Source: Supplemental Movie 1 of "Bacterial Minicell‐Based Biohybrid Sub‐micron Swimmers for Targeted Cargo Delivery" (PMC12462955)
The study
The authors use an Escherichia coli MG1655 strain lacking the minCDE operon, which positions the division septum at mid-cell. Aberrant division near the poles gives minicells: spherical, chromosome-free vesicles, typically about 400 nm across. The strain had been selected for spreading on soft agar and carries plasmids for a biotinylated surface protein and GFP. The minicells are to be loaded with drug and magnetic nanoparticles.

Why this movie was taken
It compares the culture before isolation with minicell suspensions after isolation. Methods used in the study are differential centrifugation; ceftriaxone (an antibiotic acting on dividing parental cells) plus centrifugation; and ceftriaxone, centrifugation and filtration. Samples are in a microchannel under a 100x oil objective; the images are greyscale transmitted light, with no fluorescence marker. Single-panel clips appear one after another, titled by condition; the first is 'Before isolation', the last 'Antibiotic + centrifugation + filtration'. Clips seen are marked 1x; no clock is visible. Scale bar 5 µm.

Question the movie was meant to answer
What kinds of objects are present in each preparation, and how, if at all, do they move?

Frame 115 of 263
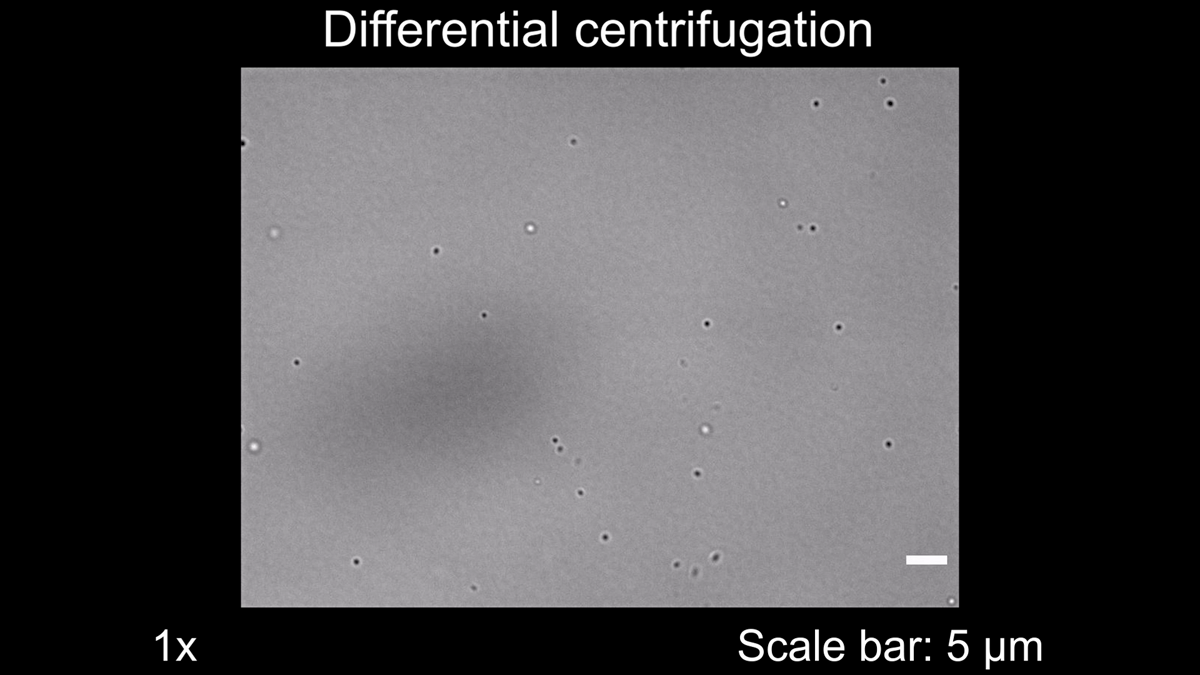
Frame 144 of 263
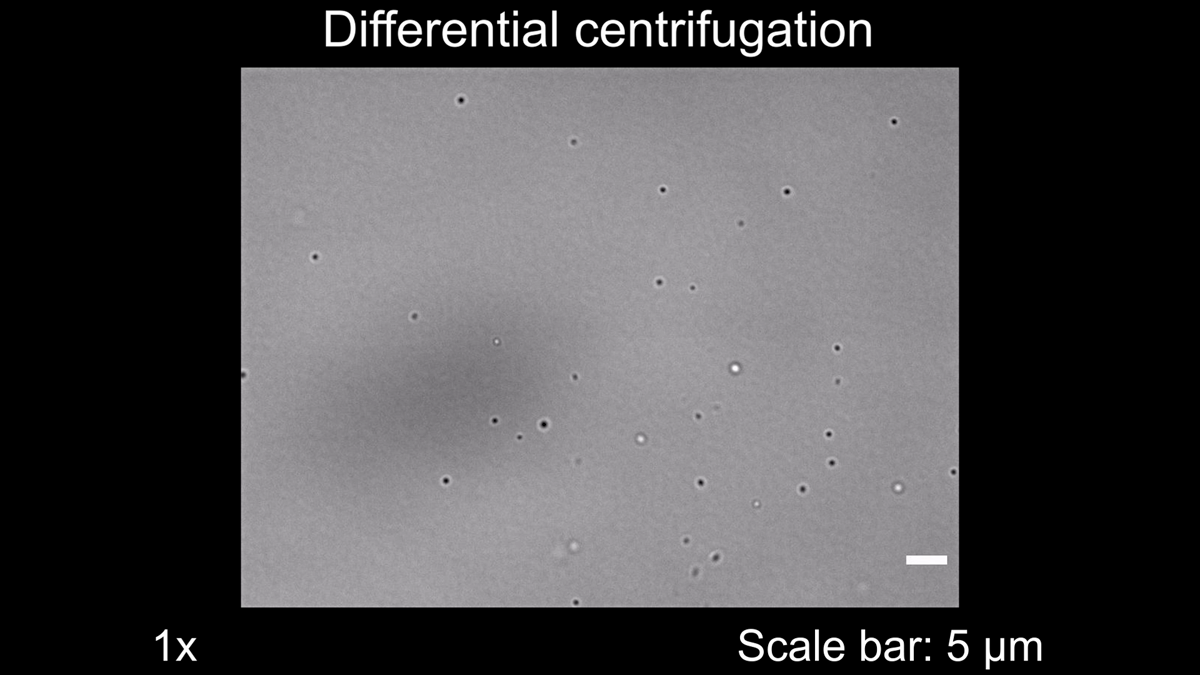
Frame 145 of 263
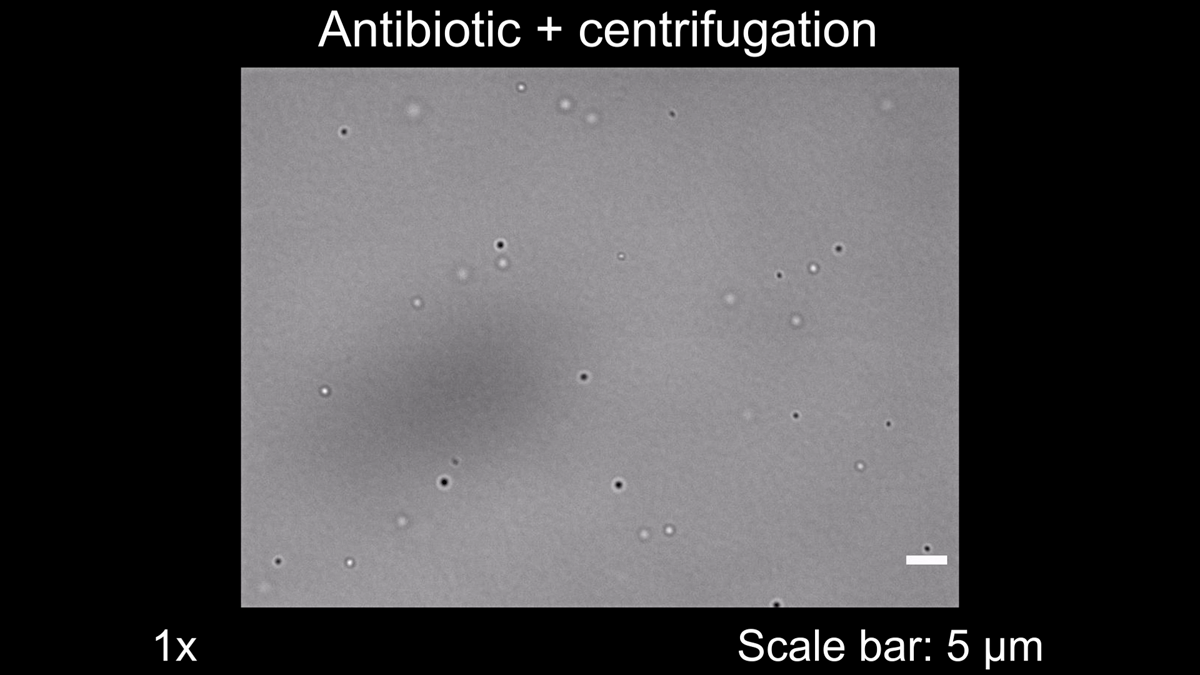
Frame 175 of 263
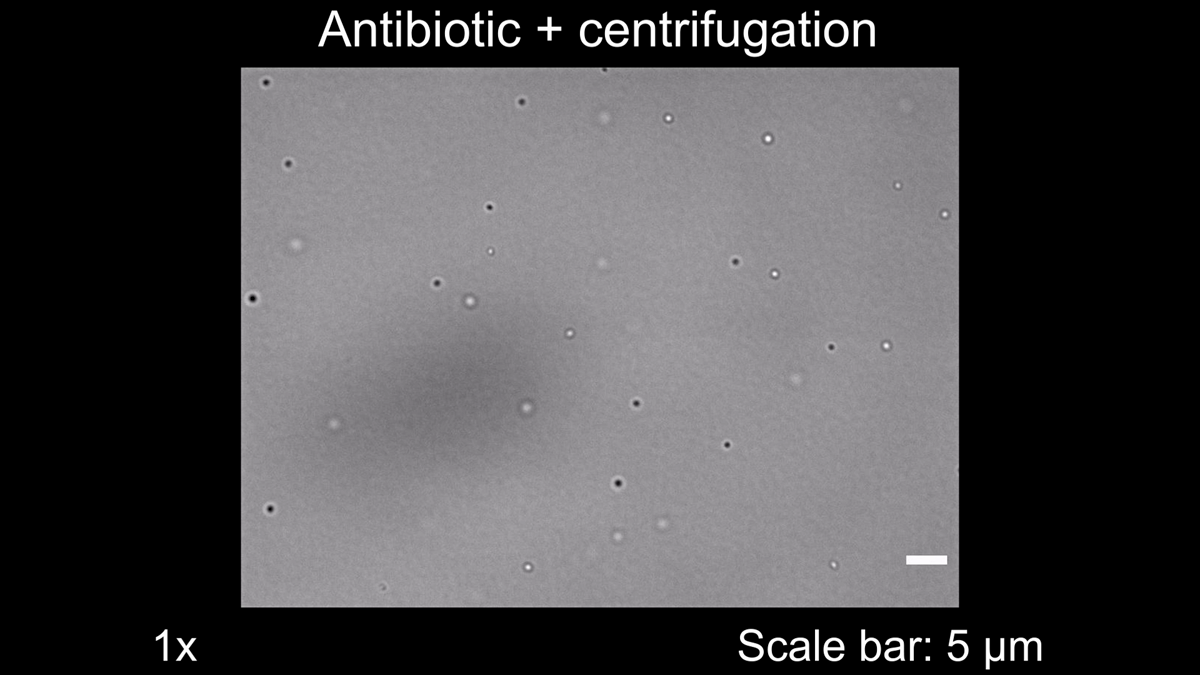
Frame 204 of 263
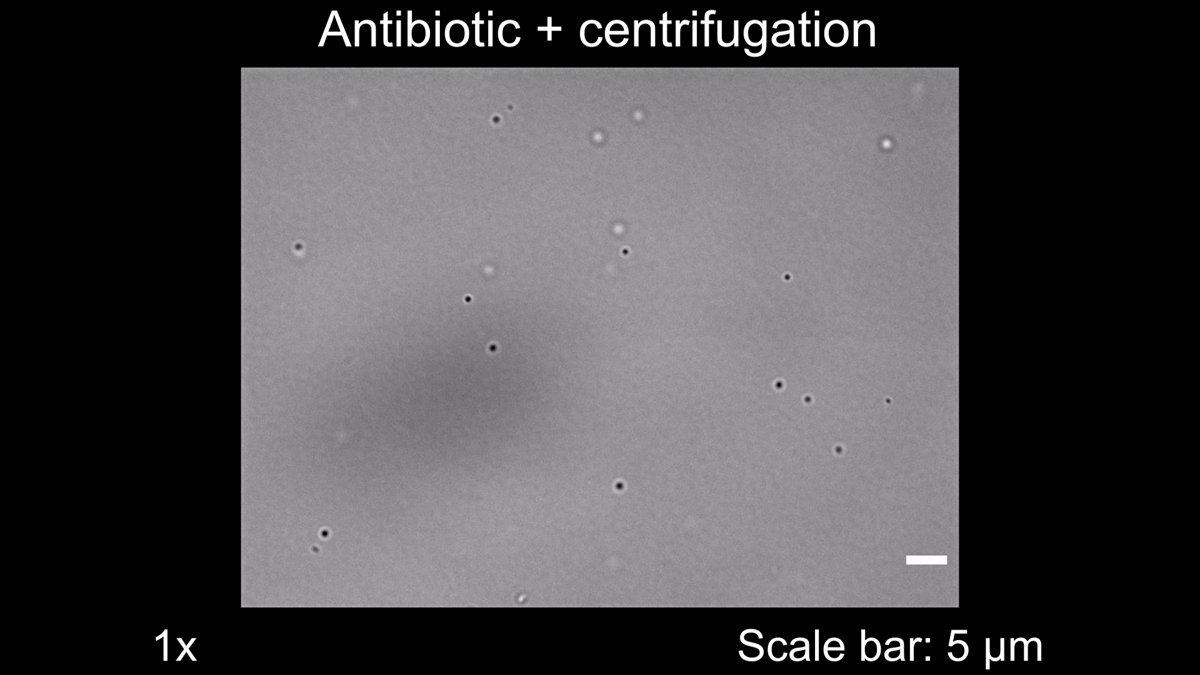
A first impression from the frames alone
Chromosome-free spheres hold a heading for tens of micrometres. Seen: several spheres travel 35–45 µm in about 30 frames. In the filtered clip one covers about 70 µm at close to 1.2 µm per frame in both halves of its track. Established: a bare sphere of about 400 nm should lose its heading by rotational diffusion within a fraction of a second. Inference: trailing flagella act as a stabilising tail as well as a motor, so the effective swimmer is the tail rather than the body. Larger-than-typical spheres or guidance by a wall are alternatives.

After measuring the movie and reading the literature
Tiny chromosome-free spheres swim surprisingly straight
In one movie, bacterial minicells that look about half a micrometre wide kept their heading far better than a bare swimming sphere of that size could, which fits long trailing flagella holding them on course, although no flagella are visible and that cause was not tested.

Untested here: whether flagella cause the straightness. They cannot be seen, and nothing was done to them. What can be tested is whether a bare sphere could swim like this.

The observation holds. The filtered-sample sphere runs from frame 205 to 263, 74.4 µm along its path and 70.7 µm net, at 1.26 and 1.30 µm per frame in its two halves. A second linker that assumes no direction finds the same track. It has company: 91 tracks exceed 10 µm net and 42 exceed 30 µm; shuffled frames give none. Only 6 of the 91 come from the filtered clip. In the first clip of Movie S4, 13 of 26 tracks exceed 8 µm.

A bare small sphere could not do this. Apparent rotational diffusion is below 0.41 rad2/s in 62 of 62 measurable tracks; simulated spheres of 0.4-0.8 µm, measured and filtered identically, manage that in at most 2%. Theory gives 21 for 0.4 µm and 6 for 0.6 µm, and the measured 0.06 would need a body over 2 µm wide. Imaged cores are about 0.53 µm, though light microscopy does not give true size here.

Several results cut the other way. My main linker favours straight tracks; without prediction, two of six filtered-clip tracks are looser, one turning 108 degrees. Size proxies do not predict straightness, but are weak. Walls matter too: in the centrifugation clip 38 of 45 tracks bend the same way (p=3e-6), as flagellated cells do beside surfaces. The other clips show no significant bias (17 of 26; 3 of 5). Tracks that cross focus are biased as well (29 of 39), so crossing focus does not prove free swimming. By established hydrodynamics a wall slows in-plane rotation of a small sphere only modestly, so I think it bends paths rather than preserving headings.

A stiff tail of 5-7 µm would give 0.14-0.05 rad2/s and one of 3 µm would give 0.56, too much. This fits a stabilising tail, by inference only.

The paper plots long, curved bare-minicell paths in Figure S8a and shows a filament in Figure 3b, without explaining persistence in what I read. A sister study links more flagella with more persistent minicell tracks, but deleting flgM to affect length brought no gain in swimming. Flagellar stabilisation is already known in principle. What remains is a numerical new case. The deciding test is persistence against filament length at fixed body size, in three dimensions away from walls.

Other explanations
1. Wall guidance: likely contributes to path shape; about 0.17 as main cause. Evidence for: 58 of 76 tracks bend the same way; centrifugation 38 of 45, p=3e-6; tracks always dark 27 of 31, p=3e-5. Bias is absent or unproven in antibiotic (17 of 26, p=0.17) and filtered (3 of 5) clips. Even focus-crossing tracks are biased (29 of 39, p=0.003), so crossing focus does not prove distance from a wall. Against as sole cause: a wall only modestly slows in-plane rotation of a small sphere (established hydrodynamics, not tested here). Subtracting mean curvature lowers Dr from 0.067 to 0.026 (centrifugation), so part of the apparent Dr is steady circling.
2. Larger bodies: about 0.05. Would need about 2-2.8 µm; a simulated 2.0 µm sphere does give <0.2 in 48% of tracks, but median core is 0.53 µm.
3. Drift or flow: about 0.01. Headings differ within frames; stuck and Brownian spheres stay.
4. Tracking selection: inflates straightness; cannot make the 70.7 µm track, found by two linkers. About 0.02 as sole cause.
5. Wrong clock: does not rescue a bare submicron sphere.

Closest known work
Nearest: PMC12203475 (opened, passages). Same: motile E. coli minicells, plotted persistent trajectories, measured run durations, stained flagella; delta-ycgR + flhDC minicells have more multi-flagellated members (~41% vs ~11%) and more persistent tracks; straighter tracks at higher viscosity. Different: speed and motor rotation also change; no comparison with sphere rotation or tail argument in what I read. Against a simple length effect: deleting flgM, meant to target flagellar length, gave no significant gain in swimming.
PMC7478972 (opened, passages): haloarchaea in 3D, Dr about 0.08; archaella increase effective length and stabilise against Brownian rotation, as in eubacteria. Same principle and similar value; different cells.
PMC5435708 (opened, passages): E. coli body length and direction; cites Mitchell's hypothesis that flagella stabilise runs. Same principle; not minicells.
PMC4438609, PMC6126814 (not opened; abstracts): circling near surfaces; hook length and directional persistence.
Left as new: a numerical estimate that submicron minicells beat the bare-sphere limit, and a same-way bend in one clip.

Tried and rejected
Low detection threshold: about 1300-1450 detections per frame and over 2300 tracks per clip, including spurious straight ones; discarded. Evenly spaced unique frames: broke tracks at repeats; corrected. Contrast, core width, speed as predictors of persistence: none. Focus crossing as proof of bulk swimming: dropped, because crossing tracks show the same turning bias. Linker without prediction: confirms the long track, finds two less straight ones. Later S4 clips: not used. Searches found no minicell paper making the Brownian argument; open titles and abstracts only.

